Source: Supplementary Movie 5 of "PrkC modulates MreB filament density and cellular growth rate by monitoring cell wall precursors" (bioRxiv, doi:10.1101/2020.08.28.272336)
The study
The authors ask how the rod-shaped bacterium Bacillus subtilis relates cell wall synthesis to growth in different nutrients. MreB forms short filaments on the membrane that move around the rod circumference together with wall-building enzymes.

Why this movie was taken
The printed minute labels fit a nutrient upshift. Cells growing in S750 maltose (a slow-growth minimal medium) were moved to CH (a rich medium) at time 0 and imaged under a CH agar pad by TIRF-SIM. The signal (grey) is then MreB-mNeonGreen (strain bYS09). Seven panels side by side are labelled 5, 15, 30, 45, 60, 75 and 90 min; each is its own short clip, and the panels need not show the same cells. Frames are 1 s apart with 100 ms exposures. Scale bar 1 µm. Unsure: the caption numbered 5 instead describes MreB-msfGFP plus Mbl-msfGFP cells (bMD203) in different media; the labels fit caption 4 better, so the strain is not certain.

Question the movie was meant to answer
Do the number and the movement of MreB filaments differ between times after the change of medium, and if so how?

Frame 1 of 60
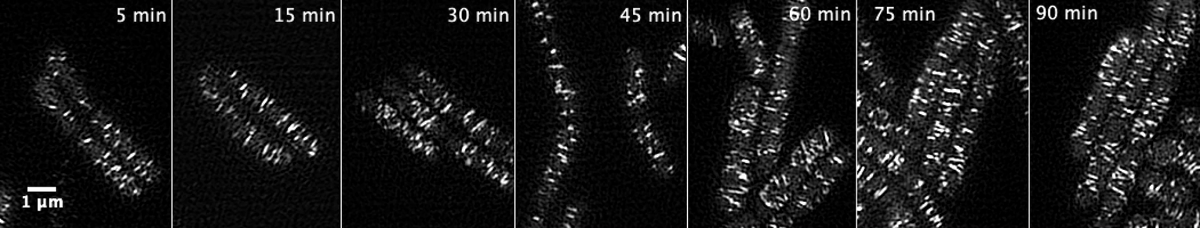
Bacillus subtilis keeps its rod shape by inserting new peptidoglycan along the sides of the cell. MreB, an actin relative, polymerises into short filaments on the inner face of the membrane. Each filament lies along the direction of greatest membrane curvature, around the rod (PMC5854468), and associates with wall synthases. From other work, synthesis itself drives the motion, so a filament moving around the circumference reports an active synthesis complex. Rich medium calls for faster wall expansion, which the cell could meet with more complexes, faster ones, or both; the clips probe this after the presumed shift from maltose to CH.

In this frame MreB, presumably the mNeonGreen fusion, is already assembled in every panel as separate spots and short bars. In the 30 min cells the bars lie mostly across the long axis of the rods, so circumferential alignment is in place. The 60 to 90 min cells carry roughly 8–9 resolvable filaments per µm² of visible surface, against about 6–7 in the earlier clips. That is a modest excess, consistent with extra MreB reaching the membrane as growth speeds up; much of the busier look comes from two to three times more cell surface in view than at 5 and 15 min. The 45 min cells show only narrow rows of filaments, probably because less of their surface lies within the TIRF field. The panels may show different cells, and one frame cannot reveal speed.

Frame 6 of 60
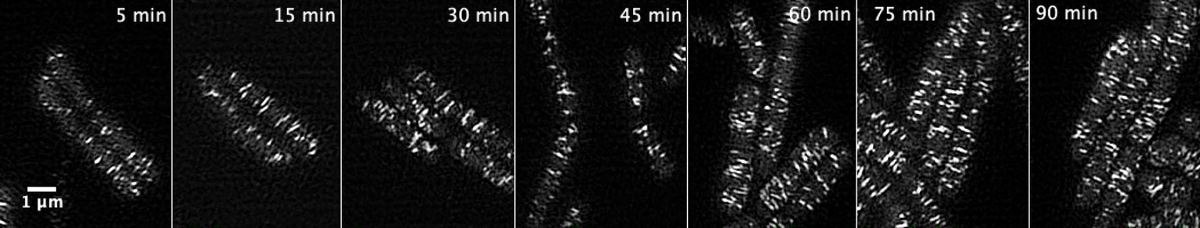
MreB filaments are being carried around the circumference while the rods themselves stay the same size, as expected over about 5 s: even a 20 min doubling time would lengthen a cell by well under 1%. In the 30 min cells, two bars along the upper edge become longer and clearer step by step while keeping their crosswise orientation. Neighbouring bright bars persist with only small changes, and the crowded group lower down rearranges. The lengthening probably reflects filaments sliding from the cell's side into the thin TIRF layer, though added subunits or two filaments meeting end to end would look similar.

Small displacements fit other work, where synthesis-driven MreB moves tens of nanometres per second, so 5 s covers only a fraction of the rod's width. The 60 to 90 min cells still carry dense filaments, supporting the earlier impression of greater abundance. This interval is too short to tell whether speed differs between panels.

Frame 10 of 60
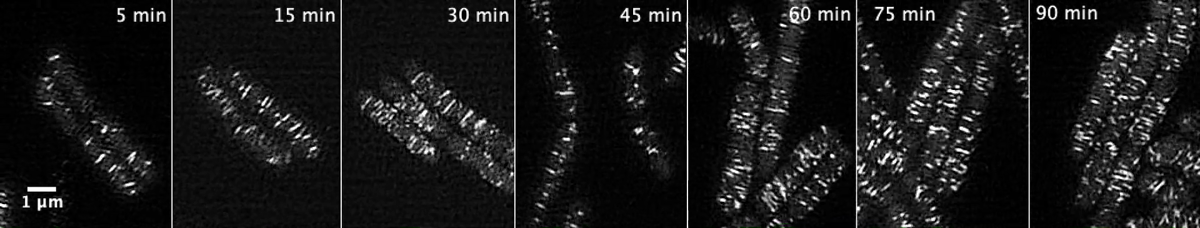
MreB filaments in the 30 min cells stay on their own hoops around the rod, changing mainly along their length while keeping their places along the cell axis. Over these 4 s the row of bars keeps its spacing. One bar fades at its inner end and looks shorter, while the next grows slightly longer and straighter. Opposite changes in neighbours suggest that each filament complex behaves independently, and they argue against a shared focus change for these two. Sliding along the hoop is probable, since MreB's known speed would give about 0.1 µm, but subunit gain or loss remains possible.

The crowded group in the adjacent cell resolves into short, roughly parallel bars. Filaments separating would do this, but haze also rises across this panel, so altered focus or reconstruction may contribute.

In the other panels most filaments persist with modest flicker, and the 60 to 90 min cells stay densely populated. No speed difference between times is evident yet.

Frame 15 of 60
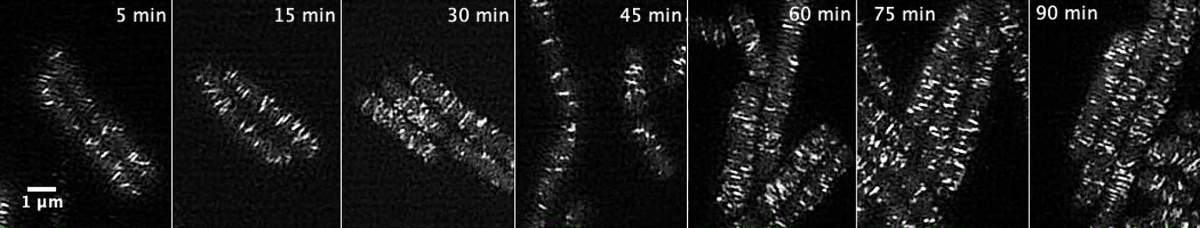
In the 15 min cells, neighbouring MreB filaments appear to move independently, some probably in opposite directions around the rod. Midway along the more densely marked cell, two separate filaments come together over about 2 s, read briefly as one long crosswise bar, then lie side by side by the end. This is best explained by filaments sliding past each other on adjacent hoops. End-to-end joining fits less well because the long bar does not last, though splitting or subunit exchange cannot be excluded. Other work shows that synthesis carries MreB in both directions, which would spread new wall around the cylinder without a common handedness.

In the adjacent cell, a short bar sharpens within about 3 s where there was only faint signal, then dims slightly. A filament entering the TIRF layer or newly assembling on the membrane could produce this.

Circumferential motion is therefore already likely at 15 min. Filaments also shift at later times and remain dense at 60 to 90 min, but no speed difference is clear.

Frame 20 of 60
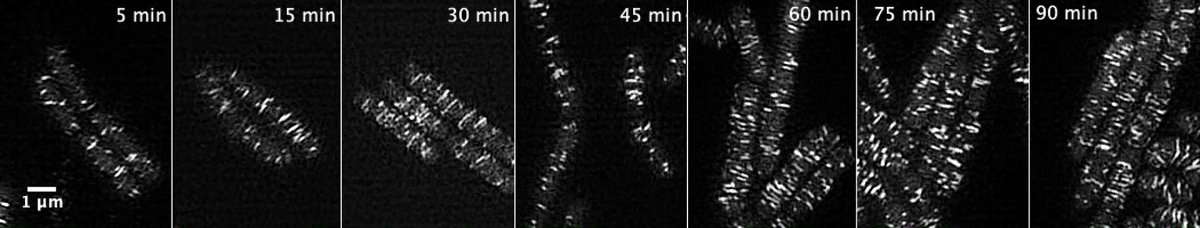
Five minutes after the presumed shift, MreB filaments are already travelling around the rod, so wall synthesis is probably running on existing complexes rather than waiting for new ones. The 5 min clip shows two chains of rods lying side by side. Near the upper end of the lower rod in the left-hand chain, two short neighbouring filaments slide past each other. One shifts toward the outer edge by roughly 0.15 µm in 5 s while the other moves a similar distance the opposite way and dims, supporting the two-way motion inferred at 15 min. Farther along the same rod, a bar slides inward by about 0.2 µm, keeping its crosswise tilt. Another small filament also moves inward but weakens after about 3 s, perhaps by losing subunits; haze varies here, so contrast may contribute.

These displacements imply about 30–40 nm/s by eye, within the range reported elsewhere (41 nm/s for MreB tracked around whole cells, PMC11208587). In a 45 min cell, a filament near one end emerges over about 2 s and persists, by arrival or assembly. Later cells remain more densely populated, but comparing speeds still needs longer tracks.

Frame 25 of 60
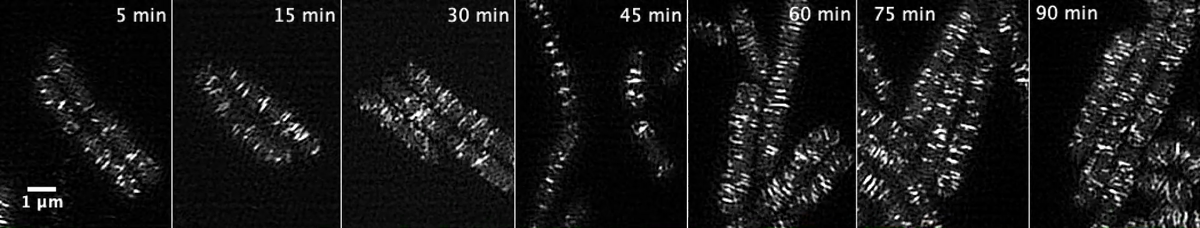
At 45 min, MreB filaments on the same or adjacent hoops meet, overlap and separate, so neighbouring synthesis complexes are probably working over the same patch of wall while moving independently. Near the upper end of one rod, two short filaments about 0.3 µm apart close their gap within about 2 s and remain a single crosswise bar, which then shortens slightly. Just below, a crowded cluster does the opposite, opening into two short filaments side by side. Circumferential sliding explains both best. The persistent bar could also be two filaments joined end to end, or unresolved on neighbouring hoops.

Farther along, another pair condenses into one bright, slanted patch, while several small filaments beyond it fade over 3–4 s. They may be losing subunits or leaving the TIRF layer around the narrow visible strip of this cell.

The 60 to 90 min cells stay densely populated. Motion is now evident at 45 min as well as earlier, but these short encounters give no reliable speed comparison.

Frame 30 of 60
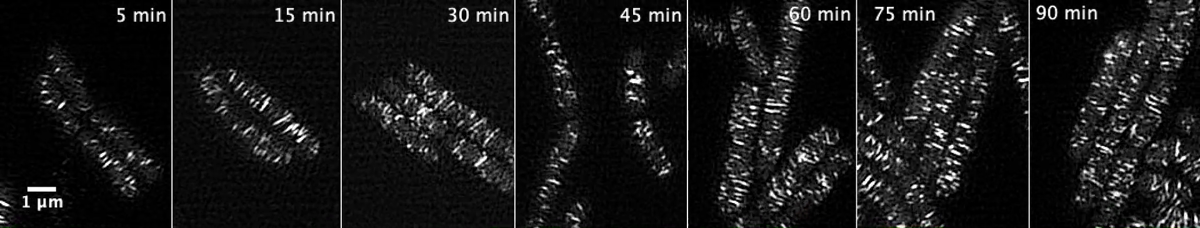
At 45 min, neighbouring synthesis complexes are probably travelling in opposite directions on hoops about 0.3 µm apart. Near the upper end of one rod, a short MreB filament slides steadily toward one side, about 0.2 µm in 5 s (roughly 40 nm/s by eye). The longer bar beside it draws in its end on that side while its other end stays put, so it may be moving the other way or losing subunits. The first rate resembles my estimate for the 5 min cells, giving no hint of a large speed change, though two filaments cannot settle this.

Farther along, the slanted patch stretches and opens by about 4 s into several short filaments, so the earlier condensation was probably crowding or overlap rather than lasting fusion. Near the lower end, two faint spots give way to a brighter bar and then several filaments. Arrival around the hoop or new assembly fits, but this stretch of cell may also have come closer to the glass.

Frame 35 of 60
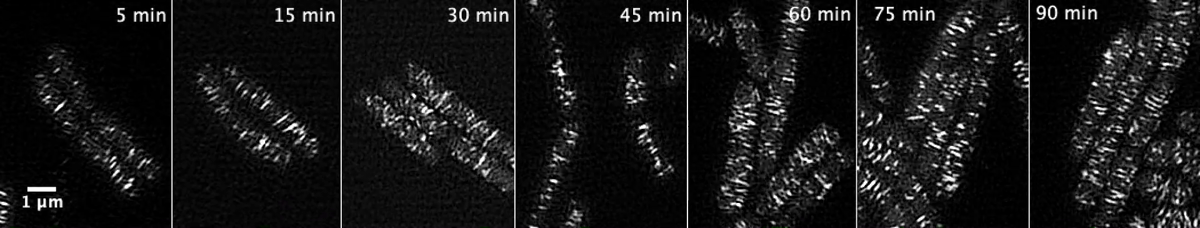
In the 15 min cells, synthesis complexes that share a stretch of wall are probably converging from opposite sides of the rod. Toward the lower end of the more sparsely marked cell, a row of three short MreB filaments sharpens while a separate filament lies about 0.3 µm away across the circumference. The gap then closes over about 2 s, giving a long crosswise bar that condenses into a bright, uneven patch. Oppositely moving filaments meeting on the same or adjacent hoops fits best. Given the earlier pairs that came apart again, this is more likely overlap than lasting joining, but the patch has not yet separated.

In the neighbouring cell, the filament nearest one end holds steady for about 3 s, then shifts slightly outward and fades, while the next bar persists. It is probably sliding out of the TIRF layer, although disassembly is possible.

The 60 to 90 min cells remain densely populated, with no clear speed difference.

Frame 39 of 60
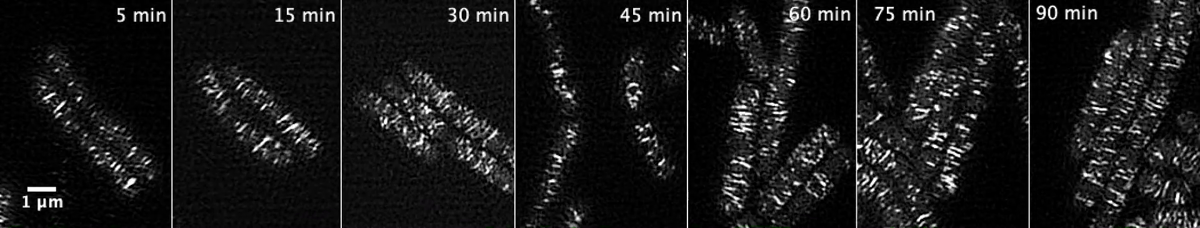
At 5 min after the presumed shift, synthesis complexes seem to be meeting, parting and becoming newly visible at several places, without any shared direction. Near the lower end of the left-hand chain, two neighbouring MreB filaments merge within about 1 s into one crosswise bar that stays bright for 3 s. In the adjacent rod, a single bar opens by about 2 s into two short, offset filaments that remain distinct. Oppositely moving filaments on the same or adjacent hoops would explain both; the lasting bar could also be end-to-end joining.

In the upper rod of the left-hand chain, one long filament barely moves while its neighbour lengthens inward by roughly 0.2 µm over 4 s. A short filament appears just below, and in the rod alongside another sharpens from a faint spot. Because the steady bar serves as a local reference, a focus change is unlikely to explain the changes beside it; filaments sliding into the TIRF layer or gaining subunits is more probable.

The 60 to 90 min cells stay densely populated, without a clear difference in speed.

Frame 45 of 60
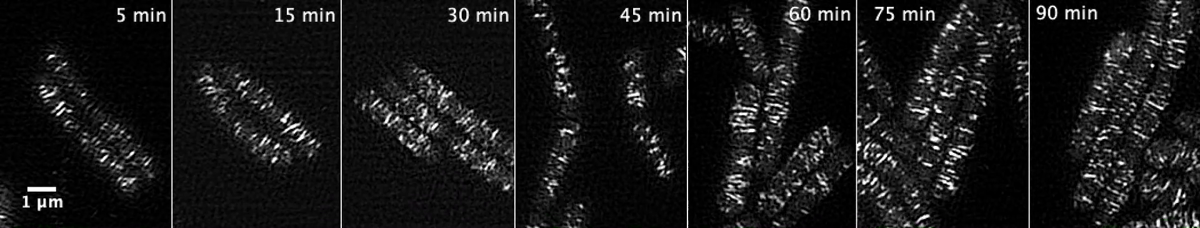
At 45 min, synthesis complexes are probably running steadily around the rod, long enough for single MreB filaments to be followed for the full 6 s. In the rod nearer the lower end of the close-up, a short crosswise filament slides about 0.3 µm toward one side (roughly 50 nm/s by eye), closing on another filament there. In the rod above, a filament near the upper end travels about 0.35 µm the opposite way (roughly 60 nm/s). A partner ahead of it moves in step at first, then dims. Bars elsewhere keep their places, so stage drift cannot explain these opposite tracks, and continuous translation fits sliding better than subunit exchange.

Just below, a ring-like cluster resolves into stacked crosswise bars within about 3 s, then rearranges again, as expected if several filaments pass through the same patch.

These speeds slightly exceed my earlier estimates of 30–40 nm/s, but a few hand-followed filaments cannot show acceleration. Filaments at 60 to 90 min remain dense.

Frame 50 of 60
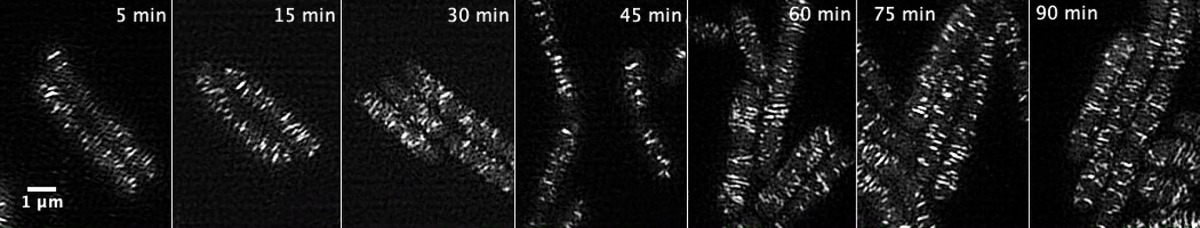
At 45 min, synthesis complexes are probably still passing one another in opposite directions around the rod. Near the upper end of the right-hand lower rod, a small MreB filament moves steadily across the cell axis, about 0.2 µm in 5 s (roughly 40 nm/s by eye), until it reaches another short filament and reads as one slanted bar. The bar just below keeps its place along the axis and shifts only slightly the other way. This rate brings my estimates back toward those at 5 min, so the faster tracks in my last note probably reflect variation between filaments.

In the neighbouring chain, the filament nearest the cell's upper end draws in one end and becomes shorter and brighter while barely travelling. Shortening without translation fits subunit loss or an overlapping partner leaving, so not every complex appears to advance continuously.

In the rod above, a long crosswise bar separates by 4 s into two spots, then reads as one compact spot, probably through renewed overlap. Filaments at 60 to 90 min remain dense, with no clear speed difference.

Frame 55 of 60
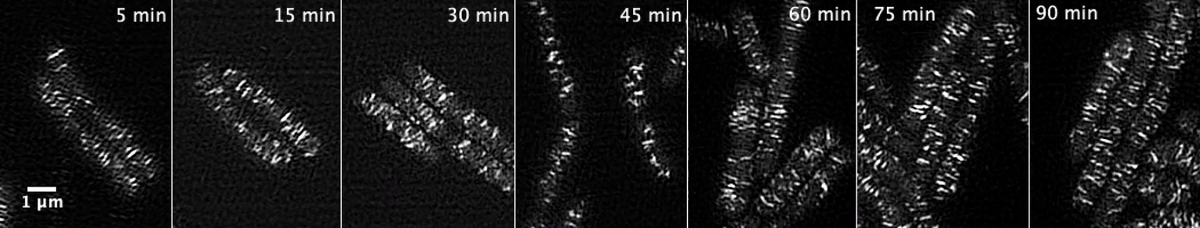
At 45 min, synthesis complexes are probably still crossing on adjacent hoops, while some MreB filaments hardly advance. In the lower part of the left-hand chain, a short bar lengthens across the rod by about 0.15 µm within 2–3 s, then resolves into two offset filaments. A partner sliding past on the next hoop explains this sequence better than polymerisation, which would not readily produce the offset pair, although growth followed by breakage remains possible. Just below, scattered faint spots give way to a crosswise bar that persists for the last 2 s, by arrival, coalescence or assembly.

In the right-hand lower rod, the slanted bar from my last note briefly opens into two short stacked pieces, again favouring overlap over lasting fusion. Its lower neighbour, and a bar midway along the rod above, move less than about 0.1 µm in 5 s. These may be paused or poorly coupled complexes, or unresolved opposing pairs.

Filaments at 60 to 90 min remain dense, with no clear speed difference.

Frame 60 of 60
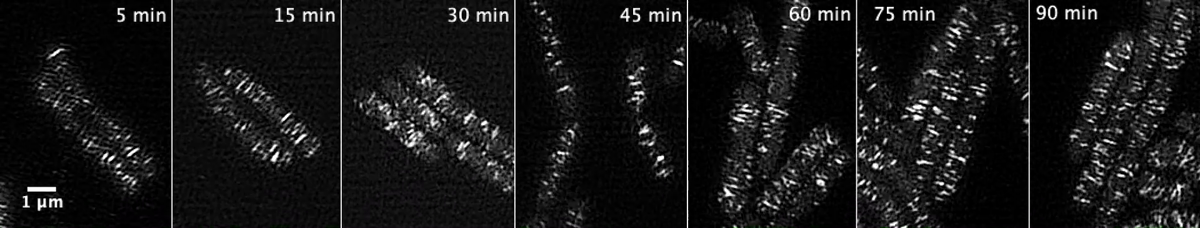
At 15 min, mobile synthesis complexes probably work beside others that hardly advance. Near the lower end of the more sparsely marked cell, a compact MreB spot stretches into a crosswise bar and slides about 0.2 µm in 5 s (roughly 40 nm/s). A filament nearer the cell edge shifts more slightly toward it, so their gap roughly halves, as oppositely moving complexes would do. In the neighbouring cell, two bright bars hold their places within about 0.05 µm. Since filaments move around them, drift is not hiding motion; the two bars may be paused, uncoupled from synthesis, or unresolved opposing pairs.

Over the whole movie, filaments travelling steadily can be followed in every panel. Their number per visible area rises from about 6 tracks per µm² at 5 and 15 min to 12 at 30 min, 15 at 45 min and 13–19 at 60 to 90 min. Their median speed stays between about 22 and 36 nm/s without a steady trend, and is 26, 24 and 22 nm/s at 60, 75 and 90 min. The cells therefore seem to meet rich medium mainly with more moving complexes rather than faster ones. This remains tentative, because each time is represented by a few, possibly different, cells and crowding shortens tracks.

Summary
*Bacillus subtilis* lengthens by inserting peptidoglycan along its side wall. Other work shows that wall synthesis drives short, membrane-bound MreB filaments around the rod, so their motion reports active synthesis complexes. The strain and the shift from maltose to CH are presumed.

Each clip covers about 59 s, too short to show clear elongation of a rod. Circumferential motion is already under way at 5 min, in two chains of rods lying side by side: filaments slide past neighbours (frames 15–20) and later meet and part (35–39). At 15 min, filaments converge and overlap (frames 10–15, 30–35), while two bars hardly move (55–60). At 30 min, bars change length along their hoops while keeping their axial positions (frames 1–10). At 45 min, neighbours pass in opposite directions (frames 25–50). The 60, 75 and 90 min cells carry dense, mostly crosswise filaments, many of them travelling steadily. New complexes probably join a process already running, although assembly cannot be separated from filaments entering the TIRF layer.

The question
Number differs with time; speed shows no consistent change. Steadily moving filaments, counted as tracks per µm² of visible surface over each clip, number about 6 at 5 and 15 min, 12 at 30 min, 15 at 45 min, and 19, 16 and 13 at 60, 75 and 90 min. The rise is two- to threefold but levels off and falls back somewhat. The density of all visible filaments changes less, from about 6 to 7–9 per µm², with 30 min already high and 45 min low. The crowded look of the late panels also reflects two to three times more cell surface in view than at 5 and 15 min. A companion upshift movie from the same study also rises between 15 and 45 min.

Movement is circumferential and runs in both directions at all times. Median speeds are 24, 24, 23, 36, 26, 24 and 22 nm/s from 5 to 90 min, so the fastest clip is in the middle and the latest is no faster than the earliest. Among filaments followed for at least 6 s, those nearly still make up over 40% at 5 and 15 min, 34% at 30 min, 16–23% at 45 to 75 min and 33% at 90 min. Thus richer growth goes with more moving complexes, not faster ones. This differs from a study that found *B. subtilis* adjusting MreB speed at constant density (PMC5467245). Each time rests on a few, possibly different, cells, and brightness scaling and crowding affect the counts.

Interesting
First, some MreB filaments stay nearly still while neighbours move (15 min, frames 55–60; 45 min, frames 50–55), and still filaments are commonest soon after the shift. They may be paused, lack active synthases or be unresolved opposing pairs. Paused filaments are known from whole-circumference tracking (PMC11208587). I am confident of the stillness but not of its cause. Two-colour single-molecule tracking of MreB and RodA or PBP2A, with and without synthesis inhibitors, would test this.

Second, filaments often cross without lasting fusion, and some appear to turn round. In the lower right-hand 45 min rod, one filament runs toward the edge of the visible strip, stops near frame 41 and returns along the same hoop by frame 46. Reversals are known elsewhere and are attributed to two opposing synthesis complexes on one filament (PMC11208587). A second filament arriving just as the first leaves could look the same, so I am moderately sure. Sparsely labelled MreB in cells standing upright would distinguish them.

Third, filaments are unevenly spread: in the left-hand 60 min rod, dense arrays lie on either side of a sparse band near the middle that persists through the clip, and its upper end is also sparse. The band may be a forming division site, where side-wall synthesis gives way to septum building, but uneven contact with the glass could look similar, so confidence is low. Fluorescent D-amino acid pulses with a membrane dye and an FtsZ marker would test it.

